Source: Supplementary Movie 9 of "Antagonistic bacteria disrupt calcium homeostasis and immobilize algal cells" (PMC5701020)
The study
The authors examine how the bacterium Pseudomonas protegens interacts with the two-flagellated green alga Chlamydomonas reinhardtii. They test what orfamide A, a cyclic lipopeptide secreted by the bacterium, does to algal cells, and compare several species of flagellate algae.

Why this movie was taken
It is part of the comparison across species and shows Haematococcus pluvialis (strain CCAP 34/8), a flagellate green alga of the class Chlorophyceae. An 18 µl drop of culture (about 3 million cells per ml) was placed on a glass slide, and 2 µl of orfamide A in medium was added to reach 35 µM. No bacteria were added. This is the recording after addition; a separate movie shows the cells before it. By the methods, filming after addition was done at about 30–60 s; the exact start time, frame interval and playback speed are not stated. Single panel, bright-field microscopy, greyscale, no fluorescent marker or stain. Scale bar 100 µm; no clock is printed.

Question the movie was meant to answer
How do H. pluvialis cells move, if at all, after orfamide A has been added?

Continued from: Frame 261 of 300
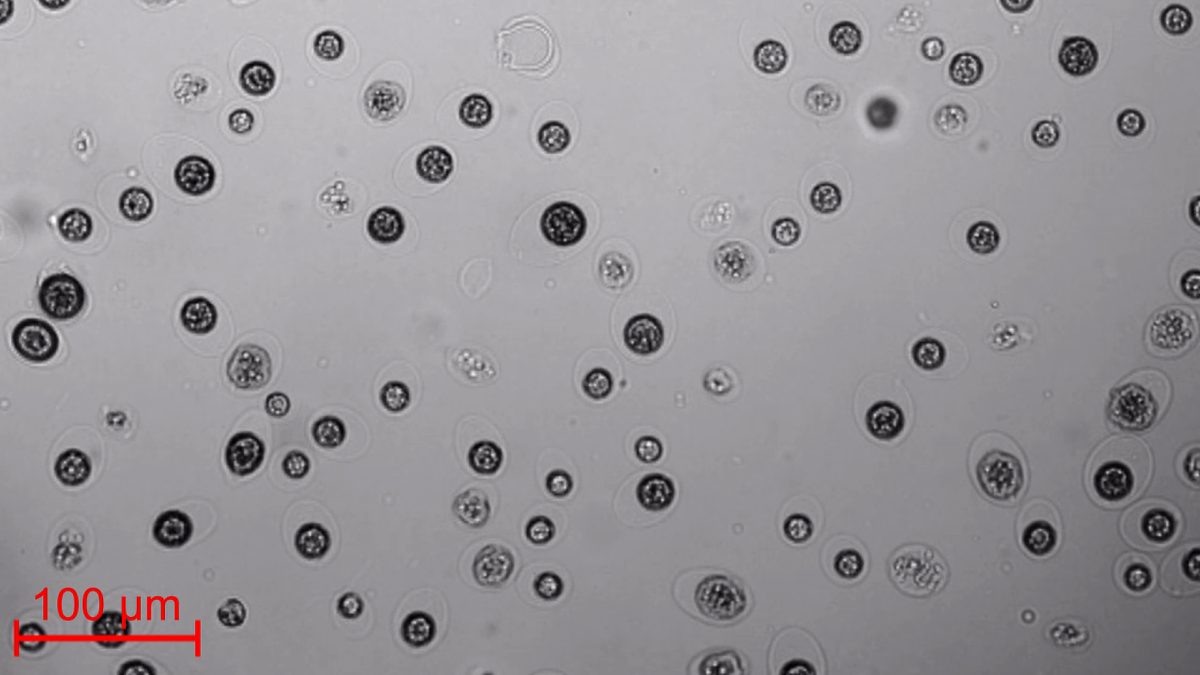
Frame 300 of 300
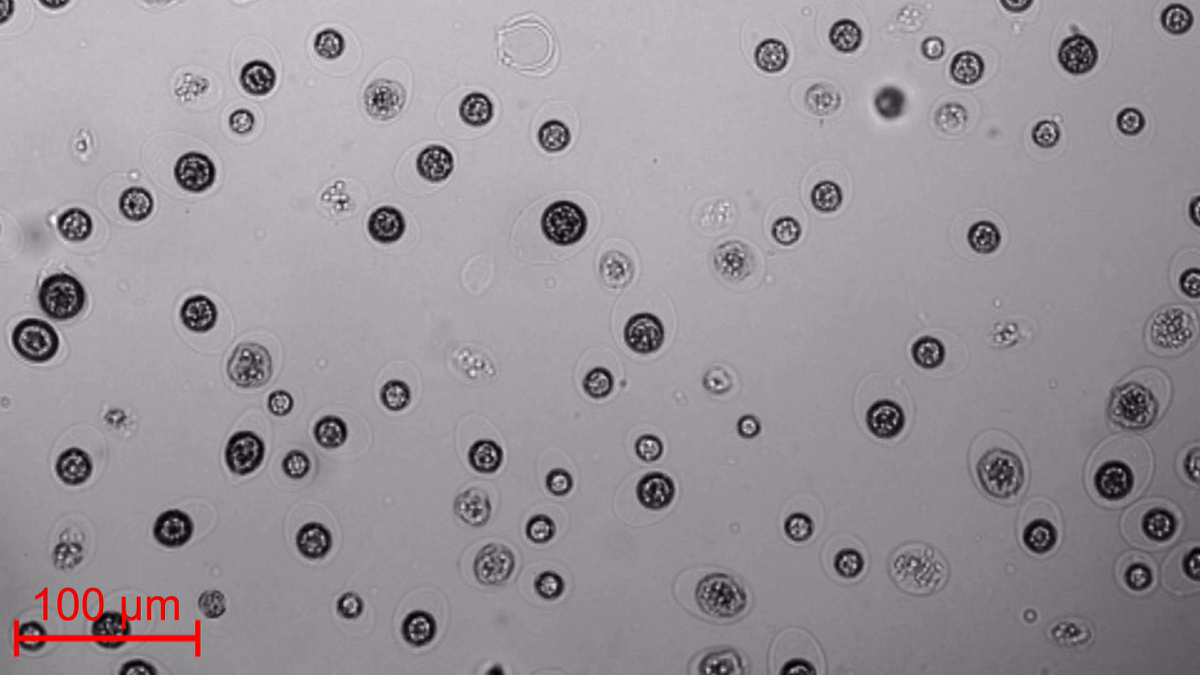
At least one *H. pluvialis* cell still swims freely late after orfamide A, so motility is not reduced to spinning cells. A small, rounded cell about 13 µm across enters from the lower edge at about frames 278–279, passes over or under a still cell, and crosses the lower centre. It covers about 165 µm in some twenty frames, the last 70 µm in eight frames, and turns as it goes. The focused, still cells seen at frame 261 all remain in place, so it came from outside the view rather than recovering from among them.

Its steps of about 3–12 µm per frame, and its shift from blurred and dark to bright-centred, suggest rolling and rising or sinking into focus. A thin line projects ahead of it in two successive frames and swings with its heading, probably a leading flagellum, which fits pulling by anterior beating. This cell may have escaped exposure or be less sensitive.

The small lower-left cell still loops in about eight frames, although its centre has wandered about 7 µm, so it is not rigidly anchored. The blurred upper-right cell drifts about 8 µm. The rest stay immobile without visible bursting. In the companion recording before addition nearly every cell swims, so the loss of motility is widespread but incomplete, and orfamide A is its likely cause.

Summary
H. pluvialis* swims with two anterior flagella driven by ATP-powered dynein, and its protoplast sits inside a wide transparent matrix. In this drop, nearly all cells are already still at frame 1 and stay so to frame 300. Most of them keep a dark, rounded, apparently intact protoplast. Swollen, granular or empty forms are present from the start, and no cell visibly bursts. A small cell near the lower left turns from the first frames: one slow revolution to about frame 41, then a reversal and loops of eight or nine frames to the end. A defocused cell in the upper right circles back and forth every six frames from the start, creeps along, and leaves over the upper edge at about frame 210, still beating. Free swimmers are rare: blurred cells at other depths cross the upper left corner (about frames 23–36) and the lower edge (about frames 220–225), and a small cell crosses the lower centre from about frame 278.

The blurred cell left in the upper right only drifts, together with a nearby particle. Both small cells that lost contrast later regain darker rims, so focus change explains them better than permeabilisation. Real time is unknown.

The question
After orfamide A, most *H. pluvialis* cells do not swim. They hold position or drift by a few micrometres; about 4% of focused cells have left their spot after ten frames. In the companion recording before addition, practically all focused cells have done so, and they swim in many directions. The cells before are oval or pear-shaped; those after are nearly spherical. A few still propel themselves: the circling upper-right cell, the spinning lower-left cell and rare free swimmers, one of which covered about 165 µm in some twenty frames. Loss of motility is therefore widespread but incomplete, and orfamide A is its likely cause. In the methanol control the authors filmed, *C. reinhardtii* keeps swimming, so solvent alone does not stop that species, but no such control is listed for *H. pluvialis*. The movie cannot distinguish shed flagella from stopped ones, and no arrest of an individual cell is seen.

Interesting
First, the lower-left cell spins in place on a loop about 12–16 µm across. Its envelope turns with the protoplast as one body, so the protoplast is not revolving inside it, and its centre wanders by several micrometres, which argues against a rigid anchor. In Chlamydomonas, cells with one flagellum orbit in this way (PMC9695637), so partial loss or stopping of flagella is a good guess, though the reversal and speed-up at about frame 41 show that its drive can change. I am confident of the spinning but not of the cause; high-speed phase-contrast imaging of the flagella would test it.

Second, immobile cells mostly keep dark, intact-looking protoplasts. Motility may fail without general lysis. In Chlamydomonas, orfamide A disturbs calcium and causes deflagellation (PMC11009677), and *H. pluvialis* can lose its flagella to a pH shock with little immediate change in form (PMC11296984). The rounding here suggests that orfamide A does more than remove flagella. Confidence is moderate for the separation and low for the mechanism. Calcium imaging, a membrane-impermeant dye, flagellar staining and a solvent control would test it.

Third, empty or nearly empty envelopes persist, and one near the centre becomes clearer from frame 7 to 211, probably by settling into focus. The matrix may outlast the protoplast and perhaps slow lipopeptide access, giving uneven sensitivity. The persistence is fairly certain; a protective role is speculative. Labelled orfamide A, with envelope thickness and arrest time measured per cell, would test it.

